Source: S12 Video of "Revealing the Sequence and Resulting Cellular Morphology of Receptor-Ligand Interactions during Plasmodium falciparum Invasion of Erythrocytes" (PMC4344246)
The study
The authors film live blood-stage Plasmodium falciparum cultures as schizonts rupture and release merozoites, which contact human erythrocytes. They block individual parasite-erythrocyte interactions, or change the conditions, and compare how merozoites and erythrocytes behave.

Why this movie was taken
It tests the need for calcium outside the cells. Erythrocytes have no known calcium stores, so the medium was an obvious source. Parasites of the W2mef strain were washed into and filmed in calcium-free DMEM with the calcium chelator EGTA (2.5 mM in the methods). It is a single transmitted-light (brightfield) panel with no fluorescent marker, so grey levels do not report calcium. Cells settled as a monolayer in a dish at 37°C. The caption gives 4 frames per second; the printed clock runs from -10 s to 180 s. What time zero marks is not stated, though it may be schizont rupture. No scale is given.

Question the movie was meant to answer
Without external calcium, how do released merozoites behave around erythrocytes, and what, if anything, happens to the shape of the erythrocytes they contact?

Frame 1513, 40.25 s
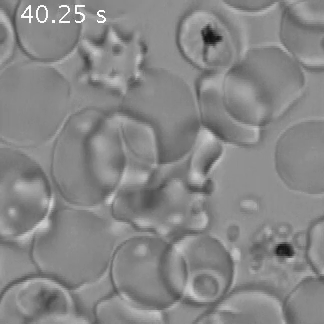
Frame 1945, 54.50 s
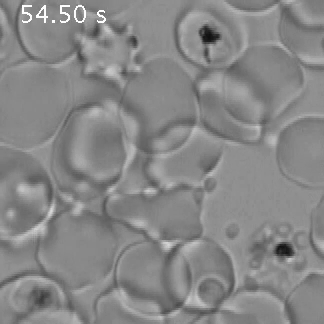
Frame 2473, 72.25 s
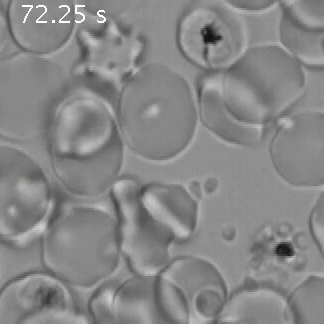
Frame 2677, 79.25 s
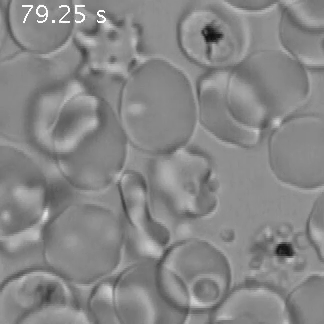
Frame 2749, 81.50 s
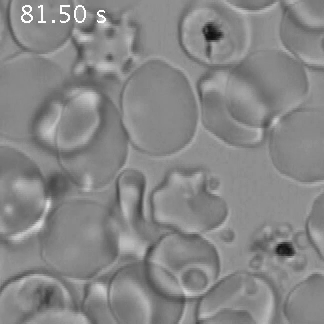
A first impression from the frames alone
A fixed pair of small bodies may act as a pivot holding one erythrocyte for about 80 seconds. From about 36 s to 118 s, in most sampled frames, some part of this erythrocyte touches or overlies the same pair of dark bodies: rod end, corner, right tip, upper rim, face, then lower rim. The bodies hardly move while the cell folds, tilts and flips around them. At 81-87 s folds converge on them, with a small branched dark structure at the rim. The notes mostly treat them as passive material on the dish. They could instead be merozoites or debris holding both dish and membrane, so that pivoting on an anchor gives part of the repeated narrowing credited to active pulling. Contact and fixed position are seen; adhesion is inferred.

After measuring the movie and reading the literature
Dish-stuck malaria parasites may tether a red cell
In one calcium-free movie, one red blood cell stays in contact with at least one of two parasite-sized bodies on the dish for over 80 seconds while it flips and folds; weak sticking would explain this, but chance contact in a crowded dish is not ruled out.

The adhesion claim needs three tests. The first, whether a freely wandering cell would stay as close, came out against it: a random walk with the same step lengths stays within 50 px of body B in 17% of runs, and the cell's own steps in shuffled order in 41%. The second, whether the cell snaps away unusually fast, also gave nothing: the two departure steps rank at the 77th and 60th percentile of its ordinary shape changes. The third, whether rotation axes pass through the bodies, could not be run because the cell flips out of plane.

What is seen is still clear. One erythrocyte touches or covers at least one of two small dark bodies in every still examined from about 32 s to 115 s, and one of them until about 120 s. This was judged by eye, as the automatic score was not specific.

The first reader's description needs correcting. Only the right body is fixed. The left one shifts about 10 px, some 1 um, while the cell folds over it. The cell leaves the right body for about 6 s, touching only the left one. The left body also touches a second erythrocyte. The refuting condition, moving clear of BOTH bodies, was not met in the stills.

Shape evidence favours weak sticking. A corner of the cell meets the left body's point, the rim lies straight between the bodies, and it leaves the left one first and the right one later. These are 1 corner and 1 two-step departure, in 1 cell. Neighbours moved 3-12 px while this cell ranged about 60 px, but that shows only that it was more mobile.

The bodies appear after rupture, not before, so merozoites or their fragments are likely; no marker proves it. I put dish-stuck, weakly adhesive merozoites at about 50% and chance overlap at 35%. Whether pivoting adds to the narrowing credited to active pulling is untested; the cell already turns edge-on at or just before the first clear contact.

In S15, the same condition, two erythrocytes look hinged on one small body; the other four movies opened show no clear like case. The source's Fig 3, S1 Fig and S2 Table give invasion and deformation, not anchoring. Tweezer work already shows a merozoite holding an erythrocyte until the bond breaks. What would be new is holding between dish and cell without calcium, and that remains a lead.

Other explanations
1. Chance overlap of a crowded, settled cell with bodies lying on the dish (~35%). For: the two null walks (17% and 41%), ordinary departure speed, neighbours that hardly move. Against: corner at A, rim pinned between A and B, A then B leaving in order.
2. A or B actively moves or pulls, as gliding merozoites (~15%). For: A shifts ~1 um; gliding on hydrophilic surfaces is reported. Against: B is still; A moves only while covered by the folding cell, so dragging fits equally.
3. Artefact of drift or repeated frames: rejected (no identical neighbouring kept frames; stable stage).
4. What flips the cell (bright merozoites on it, neighbours, flow) is a separate open question.

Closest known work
Nearest: PMC11449297 (opened at passages). Optical tweezers put a merozoite between two erythrocytes, one sometimes attached to the slide; the pulled cell stretches until the bond breaks, 24 pN in untreated NF54. Same: merozoite holds an erythrocyte, then lets go. Differs: held by another cell, imposed pull. Left as new: possible holding between the dish itself and a cell, without calcium, without imposed pull, in 1 cell.
PMC13212327 (opened at passages): review of merozoite gliding on hydrophilic surfaces and its link to erythrocyte deformation, citing Yahata 2021, which I did not find or read.
PMC4344246 (source, opened): attachment and deformation without calcium; no dish anchor.
PMC5333951, PMC4184798 (search openings only): EBA-175 and deformability; membrane wrapping.

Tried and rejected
Automatic background-ring contact score: not specific enough. Unseeded body tracks jumped to membrane; seeded tracks still had false jumps. Two neighbour tracks lost or doubtful. Null walks did not support adhesion; they rest on 14 hand-read centroids and ignore neighbours and cell shape, and use centre distance, not margin distance. Departure-speed test gave nothing unusual; it measures image change in a fixed box, not rim speed. Rotation-axis test not possible: the cell flips out of plane and has no landmarks. Labelled merozoites and a non-adhesive dish need a new experiment.

